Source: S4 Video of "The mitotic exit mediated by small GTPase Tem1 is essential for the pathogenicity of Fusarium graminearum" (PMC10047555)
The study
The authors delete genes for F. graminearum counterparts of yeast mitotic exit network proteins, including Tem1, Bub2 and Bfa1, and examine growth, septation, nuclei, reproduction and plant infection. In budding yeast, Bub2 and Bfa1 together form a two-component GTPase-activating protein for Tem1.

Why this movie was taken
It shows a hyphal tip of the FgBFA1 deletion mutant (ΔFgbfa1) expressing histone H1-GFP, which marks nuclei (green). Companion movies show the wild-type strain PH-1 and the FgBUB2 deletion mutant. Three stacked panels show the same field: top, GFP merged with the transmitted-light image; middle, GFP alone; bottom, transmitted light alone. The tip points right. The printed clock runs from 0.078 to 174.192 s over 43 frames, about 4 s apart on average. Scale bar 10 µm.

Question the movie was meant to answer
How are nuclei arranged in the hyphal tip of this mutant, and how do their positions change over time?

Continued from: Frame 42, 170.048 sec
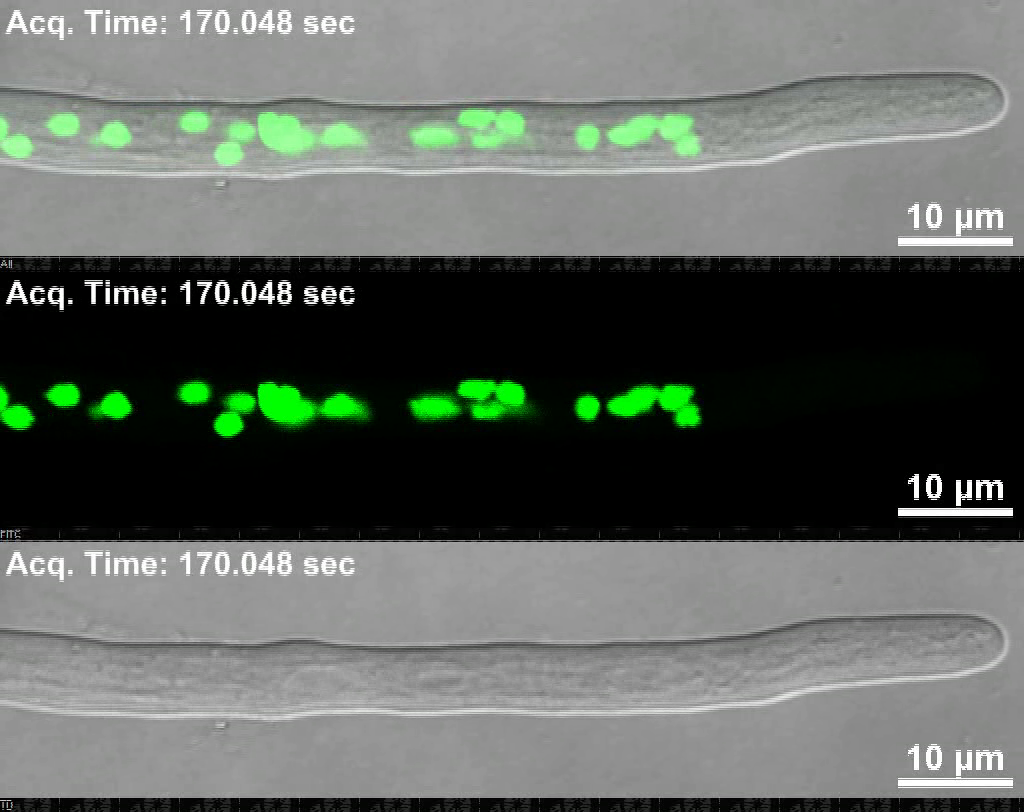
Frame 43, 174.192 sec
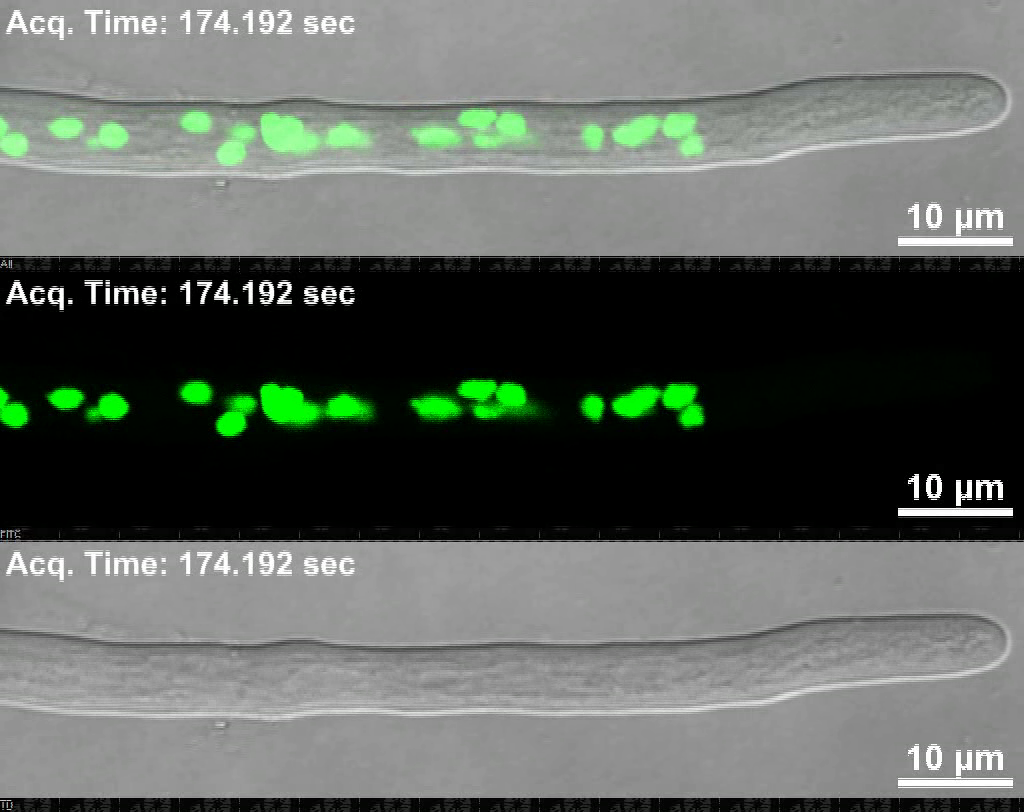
The hypha continues to extend while nuclei far behind the apex make small opposing movements. In this single 4 s step the apex gains about 0.2 µm and the leading nuclei 0.3–0.4 µm, while the middle group barely moves. In the following trio, the foremost nucleus, which had just run forward, slips back about 0.2 µm as the second edges forward. These shifts are near the measurement limit, but they fit the alternating pulls already inferred. The small chromatin body beside the foremost nucleus is still there and is now slightly more distinct, again arguing against fusion without showing whether it is an extension, a micronucleus or a partly hidden nucleus.

Over the whole movie the apex grew about 11 µm, near 4 µm/min, behind which the leading nuclei kept a nucleus-free tip of about 25–27 µm. Without Bfa1, nuclei are thus unevenly clustered yet mobile, and none visibly divides. The companion wild-type hypha carries only about five to seven nuclei over a similar length, mostly in single file or pairs, so crowding is the clear difference between the two, though each strain is shown by one hypha. Three minutes cannot test mitotic exit.

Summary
A *Fusarium* hypha extends at its apex while many nuclei share the cytoplasm behind it. In filamentous fungi generally, cytoplasmic flow and microtubule motors move nuclei forward and space them. Here FgBFA1 is deleted and H1-GFP marks the chromatin. Over 174 s the apex grew about 11 µm, near 4 µm/min, while the wall bump farther back stayed in place. About 17–20 nuclei lay in uneven clusters at 0 s, with the foremost 25 µm from the apex. The leading group advanced about 9.5 µm, so the nucleus-free tip lengthened only to about 26–27 µm.

Other nuclei moved less uniformly. Several rear nuclei sprinted between 29 and 46 s, one at about 8 µm/min, the middle group outpaced the apex around 71 s, and nuclei behind the clusters reversed repeatedly, first near 42 s and most strikingly at about 104 s, when two neighbours jumped in opposite directions. From 133 to 154 s the forward groups moved almost as units. Shared forward flow plus motor pulling would probably produce this mixture. No nucleus visibly divided.

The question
Nuclei in this mutant tip are numerous, compact and irregularly clustered behind a long nucleus-free apex. All the forward groups advance with growth, but their spacing changes. From 0 to 174 s, the gap between leading and middle groups narrowed from about 7 to 4–5 µm, while the one behind the middle group widened from about 1 to over 3 µm.

The companion movies put this in context. The wild-type hypha holds about 5–7 nuclei over a similar length, mostly in single file or pairs, with less than two-thirds as much labelled nuclear area per length of the nucleated region; the FgBUB2 mutant is even more crowded than this one. Separate work counted about 6 nuclei per 100 µm in wild-type hyphae, evenly spread, and more after loss of FgMob1, another mitotic exit network component (PMC13294386). Crowding thus fits loss of the Bub2–Bfa1 brake, but each strain is shown by one hypha. Sprints and a nucleus-free tip are not peculiar to the mutant: wild-type nuclei also run at about 10 µm/min, and the wild-type nucleus-free tip is longer, near 42 µm. The movie does not show how the extra nuclei arose.

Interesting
1. The leading nuclei hold a nearly constant distance from the apex. Forward flow or a balance of microtubule forces could set it. The distance is well supported, the mechanism is not. Tracking nuclei alongside labelled mitochondria or inert particles, then briefly depolymerizing microtubules, could separate the two.

2. Nuclei behind the rear cluster reverse and pass neighbours, while forward groups move more coherently. Microtubule pulling may be more variable there, or nuclei elsewhere may be held together. I am confident of the reversals, moderately of motor involvement. No comparable reversal is clear in the wild-type movie, but it shows too few nuclei to call this a mutant trait. Imaging tubulin and spindle pole bodies, with dynein or kinesin mutants, would test this.

3. A small chromatin body stays beside one rear nucleus from about 50 s, follows it through a 1.4 µm jump, merges with it near 129 s and is distinct again by 158 s. It is probably carried with that nucleus, as an extension, a partly hidden nucleus or a micronucleus, the last suggesting a past segregation error. Wild-type nuclei also draw out thin extensions, which favours the first. Confidence is low. Fast z-stacks with a nuclear-envelope marker would distinguish these, and counts in wild type and mutant would show whether it matters.

